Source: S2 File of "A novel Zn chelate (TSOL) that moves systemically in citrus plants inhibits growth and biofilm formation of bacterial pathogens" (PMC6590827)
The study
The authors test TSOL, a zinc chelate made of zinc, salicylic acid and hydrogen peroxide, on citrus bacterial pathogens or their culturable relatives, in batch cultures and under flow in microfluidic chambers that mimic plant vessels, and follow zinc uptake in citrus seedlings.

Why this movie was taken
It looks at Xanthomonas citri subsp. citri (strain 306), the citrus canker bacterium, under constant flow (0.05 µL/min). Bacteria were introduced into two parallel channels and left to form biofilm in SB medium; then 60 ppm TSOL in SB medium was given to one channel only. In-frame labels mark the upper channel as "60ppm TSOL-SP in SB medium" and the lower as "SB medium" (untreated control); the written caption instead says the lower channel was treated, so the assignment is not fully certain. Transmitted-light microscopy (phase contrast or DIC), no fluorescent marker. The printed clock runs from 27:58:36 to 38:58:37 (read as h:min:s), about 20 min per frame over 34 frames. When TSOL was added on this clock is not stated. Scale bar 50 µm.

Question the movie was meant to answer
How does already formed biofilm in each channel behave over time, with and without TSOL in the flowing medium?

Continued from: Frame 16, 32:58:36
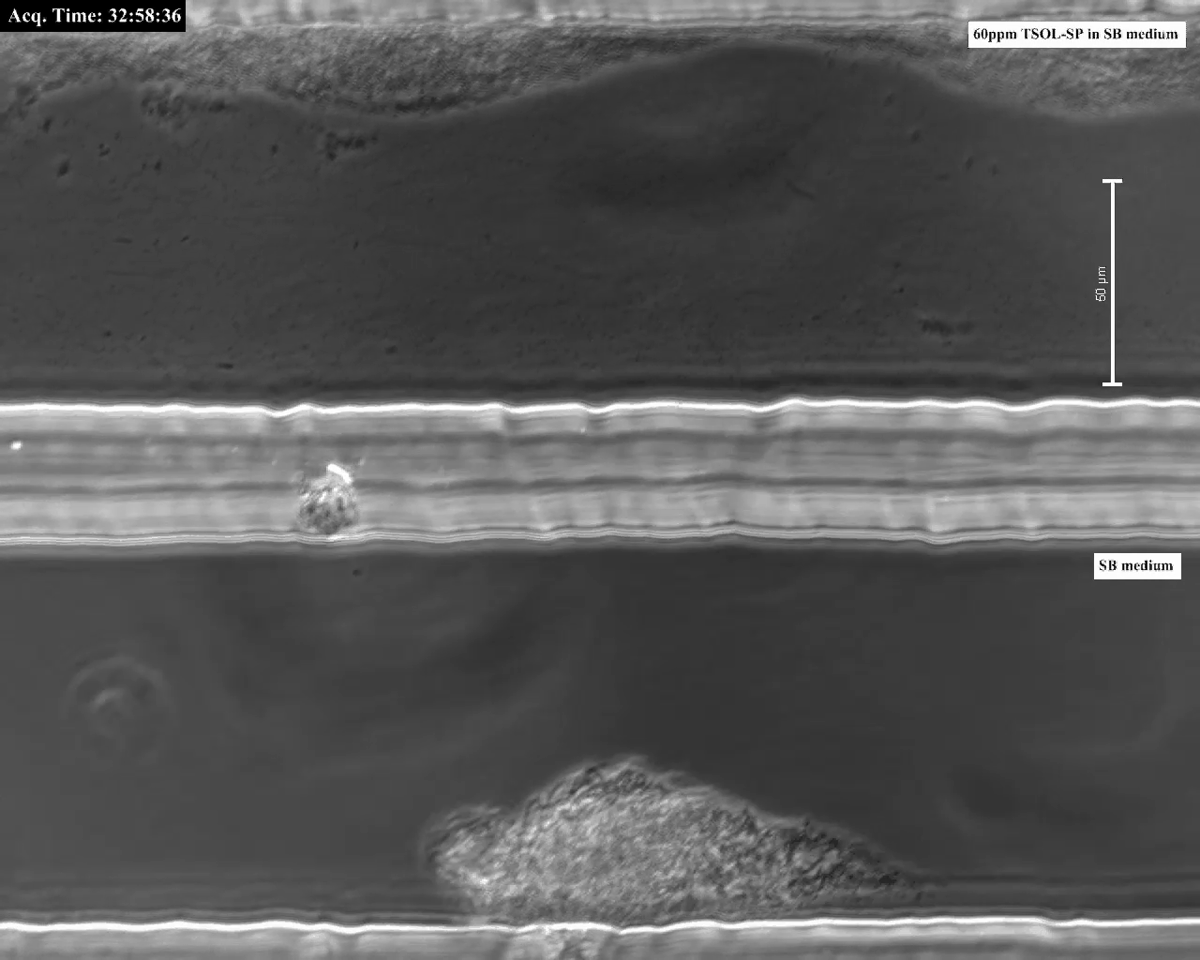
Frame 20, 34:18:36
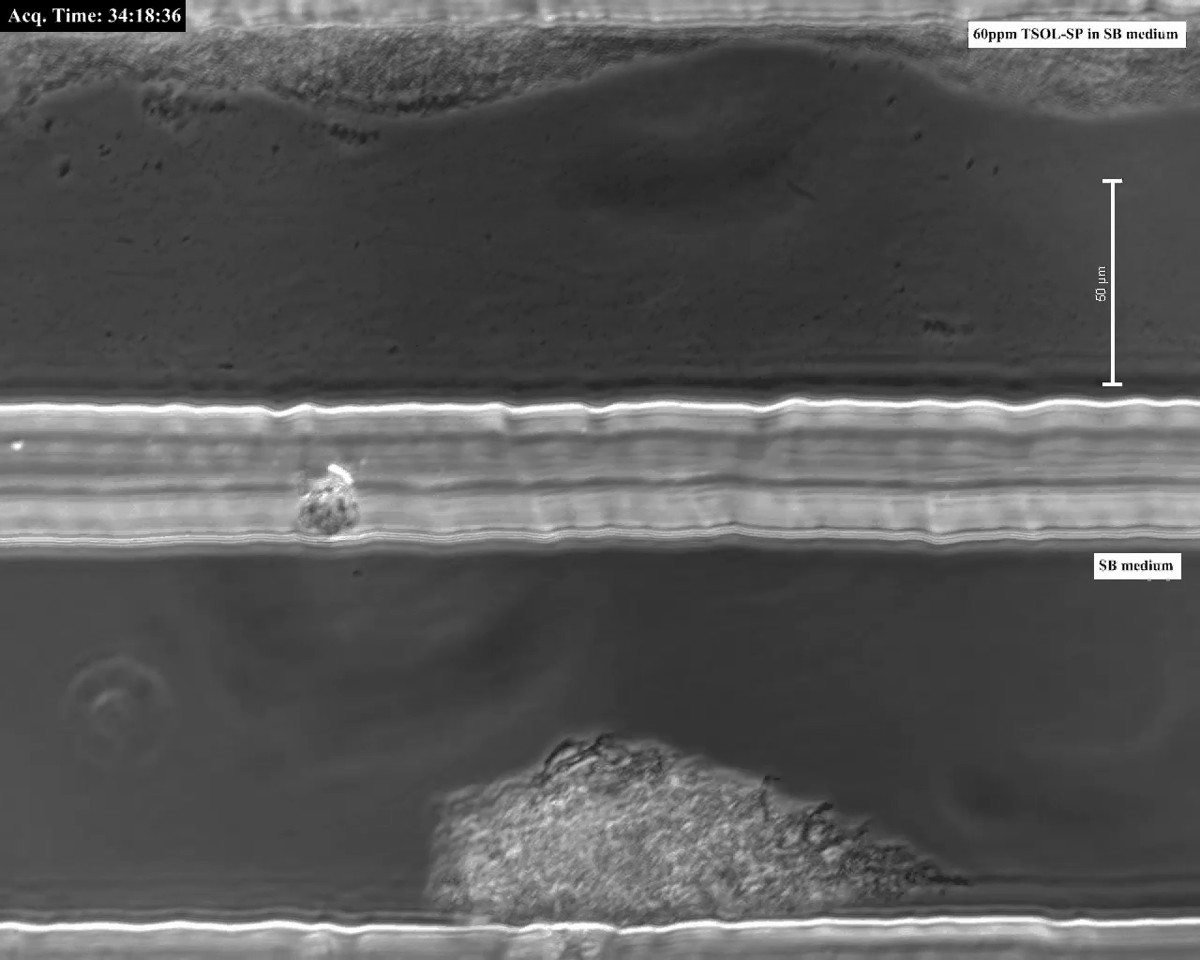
The SB-labelled colony keeps growing without shedding, and its upstream lobe has become part of the main mound. Over 80 minutes the crest rises steadily from about 40 to 46 µm, total length increases from about 119 to 132 µm, and the visible profile enlarges by roughly 30%, much as in the earlier regrowth. The saddle between lobe and crest fills progressively, and so does the undercut at the wall, leaving a compact, steep upstream face. The colony's farthest upstream limit hardly moves, so dividing cells and new matrix are filling gaps there rather than advancing; captured cells could contribute.

Downstream, the thin tip lengthens by about 13 µm, and dark strands project from the flank. These are probably cell-rich matrix, pushed out by growth or loosened by drag, but they remain attached.

In the TSOL-labelled channel, the wall layer keeps its outline. One small clump beside it appears to shift about 2 µm without washing away, so it may be held flexibly, while growth still appears arrested.

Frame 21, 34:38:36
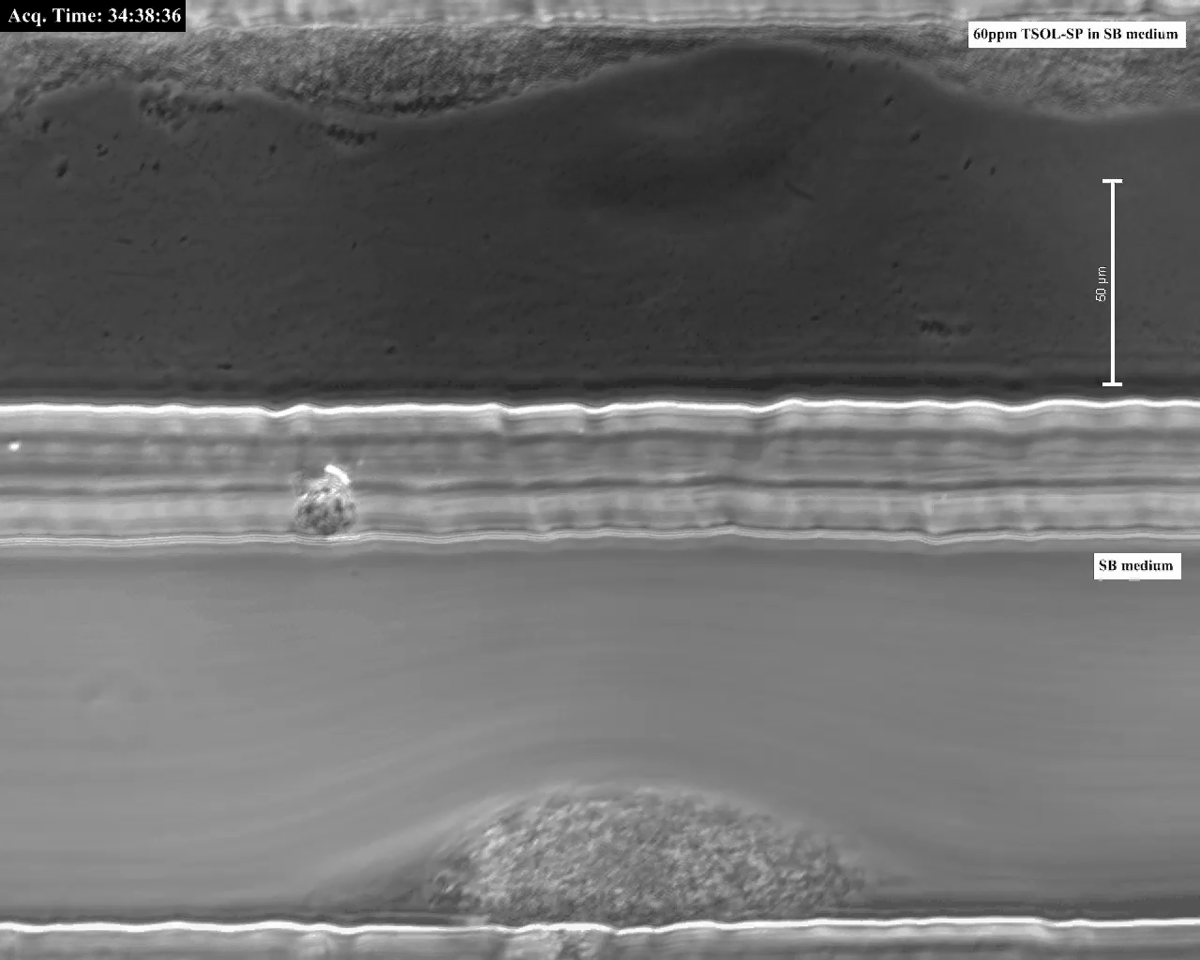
The SB-labelled colony sloughs again, apparently losing about a third of its visible profile within one 20-minute interval. Its outline falls from about 46 to 34 µm, and the stranded crest, the downstream tip and the upper upstream shoulder are no longer visible, leaving a smooth, dense dome still anchored to the wall. Bright haze may hide part of a faint outer fringe, so these losses are upper estimates. As before, the outer matrix probably failed while basal adhesion held. This time the colony had no long tail, so drag on a taller, more obstructive mound with loose outer matrix may have been enough.

The medium is hazy again, with streaks that bend over the colony as fluid would. They probably come from suspended cells or fragments moving during the exposure, which makes the optical explanation for the earlier haze less likely. The haze also fills the presumed upstream fluid, so this mound is not its only source; biofilm released upstream, or a flow surge, may have helped strip or flatten it.

The TSOL-labelled layer stays unchanged and its fluid clear.

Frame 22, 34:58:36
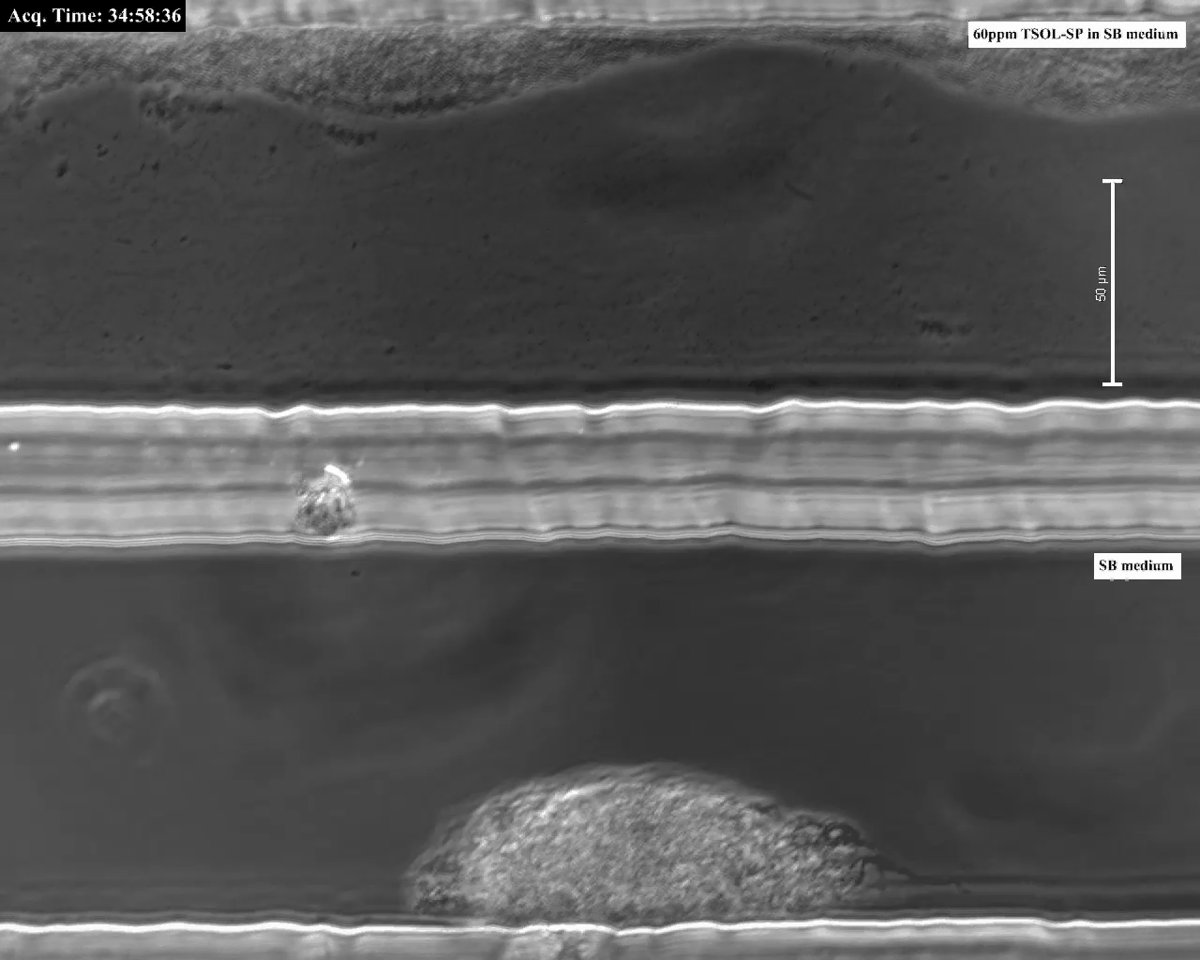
The SB-labelled colony appears to recover about 6 µm of height in 20 minutes, but growth alone probably cannot explain this. Its outline goes from about 34 to 40 µm and its visible length from about 108 to 117 µm, whereas earlier the crest needed about 80 minutes to gain that height. As the medium clears, loose, textured matrix becomes visible over the crest and both flanks, so haze probably hid part of this layer. Matrix flattened by a flow surge could also have sprung back, and captured fragments may contribute.

Real loss remains likely: compared with the clear view 40 minutes ago, the colony is still about 7 µm lower and 15 µm shorter, its profile is nearly a fifth smaller, and the stranded crest is gone. A dark, cell-rich lobe and thin strand are attached at the downstream foot. Clearing of the haze again fits a passing burst of suspended material.

The TSOL-labelled layer and its clumps remain unchanged.

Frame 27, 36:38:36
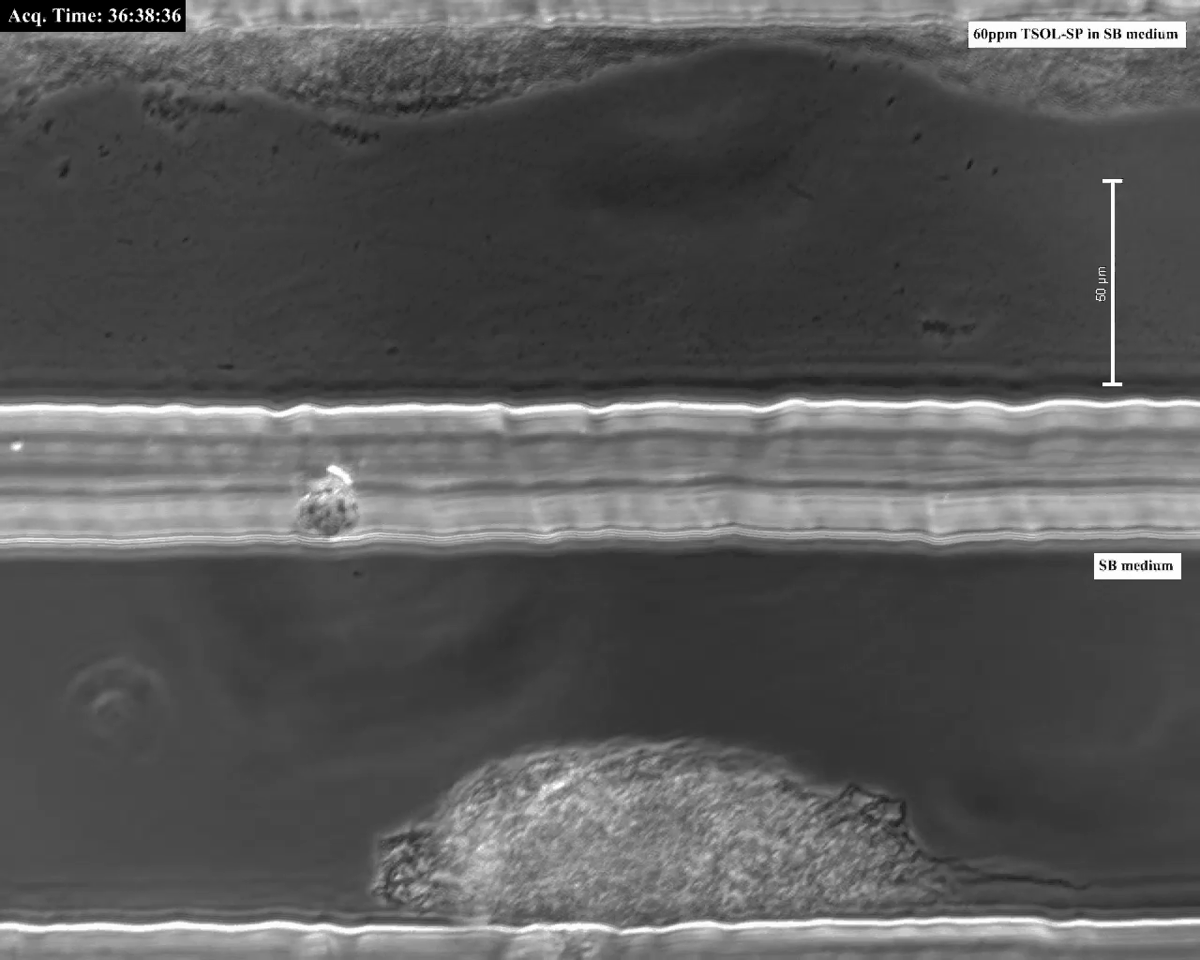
The SB-labelled colony is regrowing after its second loss, and cells in its remaining core probably drive this by dividing and secreting matrix. Over 100 minutes the crest rises gradually from about 39 to 45 µm and the visible profile enlarges by roughly half. This pace supports the idea that the previous 20-minute "recovery" was mostly clearing haze or elastic rebound.

As after the first sloughing, a dark, irregular lobe builds at the upstream foot and advances about 8 µm against the flow, so growth or captured cells must supply it. Downstream, the foot spreads and the attached strand lengthens by tens of micrometres, probably cell-rich matrix stretched by drag. Dark folds on the shoulder above it suggest loose outer matrix like that lost before.

In the TSOL-labelled channel the wall layer stays unchanged. Cell-sized specks beside its downstream part stand out more sharply, but they occupy the same places as faint specks present since the start, so a small focus shift, not arriving or dividing cells, explains them. They remain attached, and growth in the layer still appears arrested.

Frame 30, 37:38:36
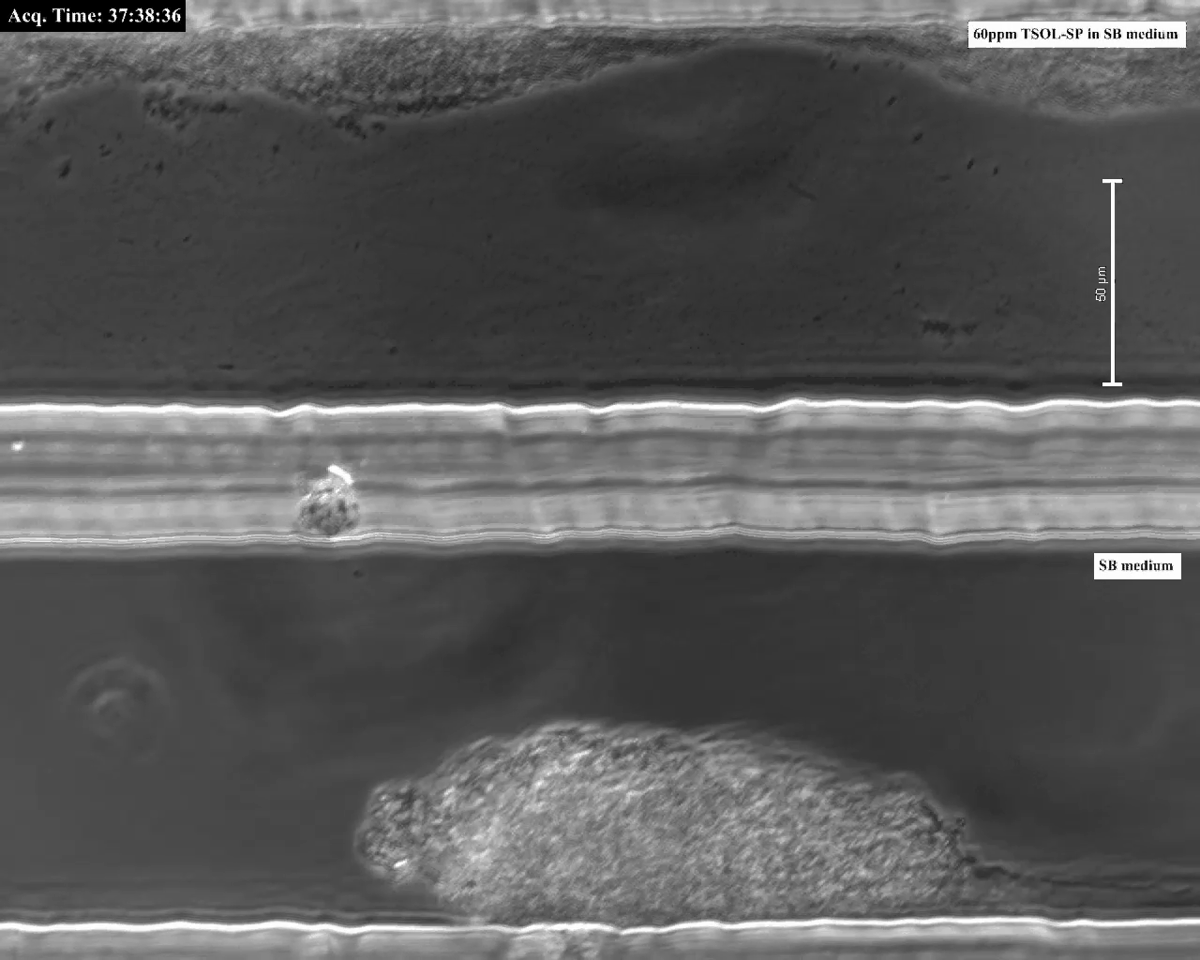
The SB-labelled colony keeps growing and now stands taller than before its second loss, again suggesting that height alone does not set when it fails. Over the hour its crest rises steadily from about 45 to 50 µm and moves upstream, consistent with division and matrix production being strongest on the side that meets fresh medium. The irregular lobe there thickens and advances about 4 µm against the flow, but its underside also lifts off the wall, leaving an overhang. Growth behind it is probably pushing it outward, and a front with little basal attachment may be easier to tear away.

Downstream, the folded shoulder travels about 15 µm with the flank and smooths into a rounded front, so its loose matrix was carried along and filled out rather than shed. The strand now runs out of view, probably drawn out by drag.

In the TSOL-labelled channel, the small clump that shifted earlier moves about another micrometre and now touches the layer's edge. It stays attached, so tethers, drag or pilus-driven movement could be pulling it in. Elsewhere the layer keeps its outline, and the specks stay in place without visibly multiplying.

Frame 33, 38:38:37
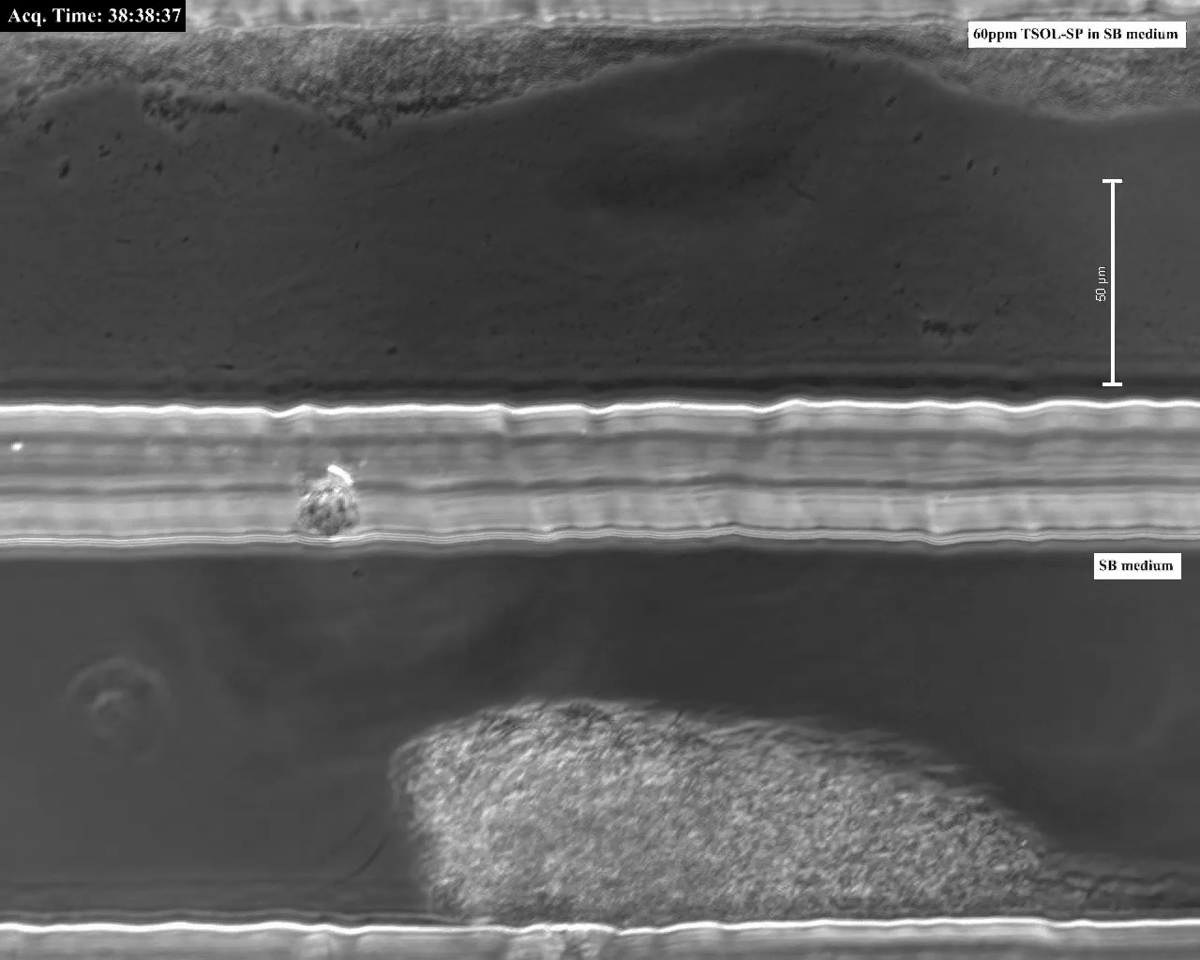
The SB-labelled colony keeps growing, but its poorly anchored upstream lobe gives way. Within the first 20 minutes the lobe disappears as a separate body and the upstream limit retreats about 6 µm. The saddle behind it fills by about 5-6 µm at the same time, against 3-4 µm in the preceding intervals, so drag may have folded part of the lobe back onto the mound. The visible profile gains only about half its usual increment, however, so some of the lobe was probably torn away or compacted. Its weak hold on the wall supports the earlier suspicion about the overhang. This failure stays local, unlike the two sloughing events.

Over the hour the crest rises from about 50 to 55 µm, and the downstream front advances steadily by some 16-19 µm, its blunt end drawn into a smooth slope. Division and new matrix probably supply the bulk, while flow carries soft outer material downstream and streamlines the colony.

In the TSOL-labelled channel, the clump at the layer's edge changes shape within the first 20 minutes and forms a small point on the edge, then stays still. The rest of the layer keeps its outline, so this looks like rearrangement rather than growth or shedding.

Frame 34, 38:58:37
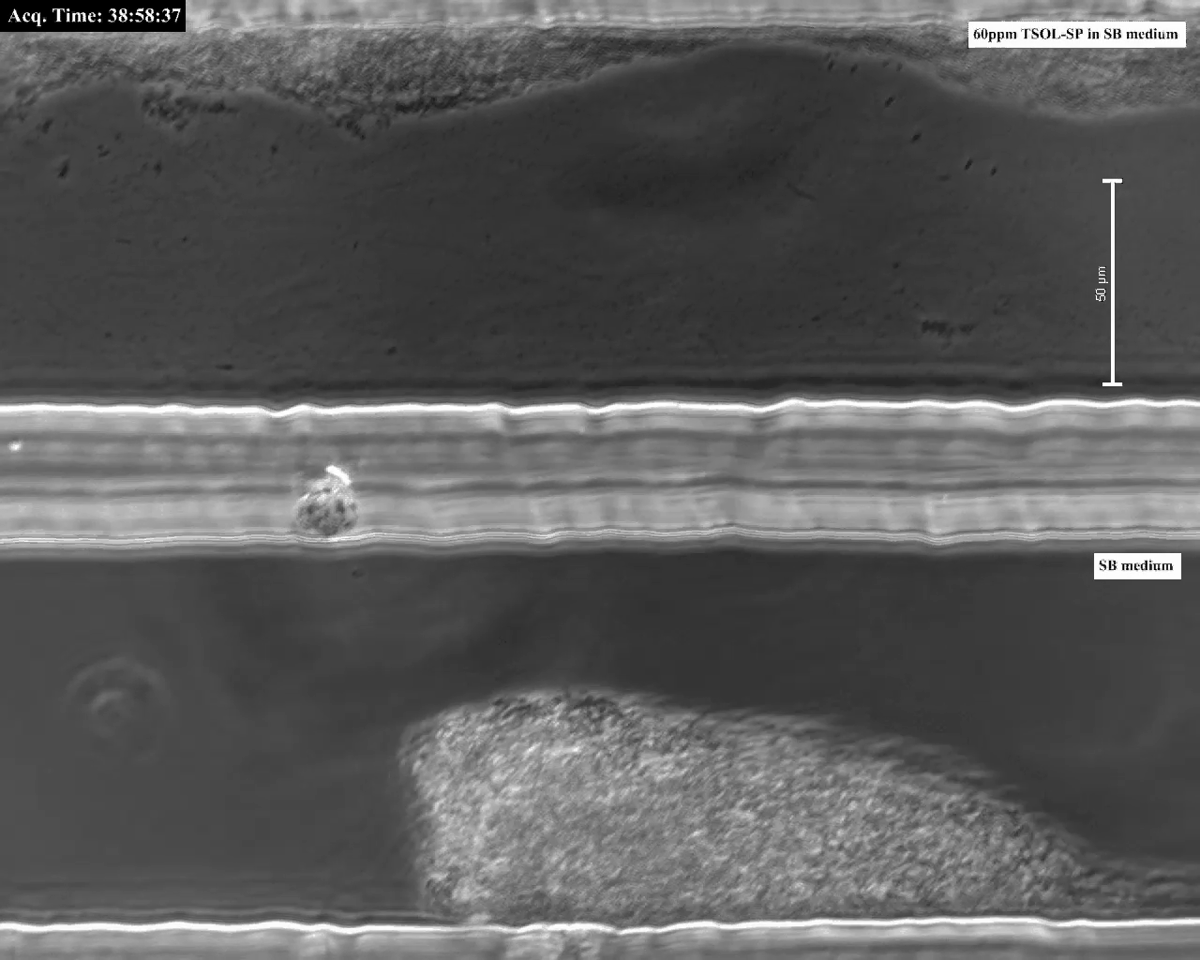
The SB-labelled colony ends the recording still growing, so two sloughing events and the loss of its lobe have not exhausted it. In 20 minutes the crest rises by 2-3 µm to about 58 µm, and the dark patch there again rides outward with the surface, as expected if division and new matrix push from beneath. The downstream front advances by 7-10 µm, faster than in the previous hour, while the mid-flank rises only about 1 µm and its texture slides about 3-4 µm downstream; drag is probably helping to move soft matrix toward the tail. The upper upstream face draws back about 1-2 µm and stands more upright over its foot, leaving less overhang.

In the TSOL-labelled channel, the wall layer keeps its outline. The cell-sized specks beside it look sharper, but they are the ones attached there since the start, seen in better focus, so there is no sign of new arrivals or release from the layer. Eleven hours in which the layer's edge moved by less than about 1 µm, apart from the clump that joined it, fit arrest with adhesion intact, but do not establish death or TSOL as the cause.

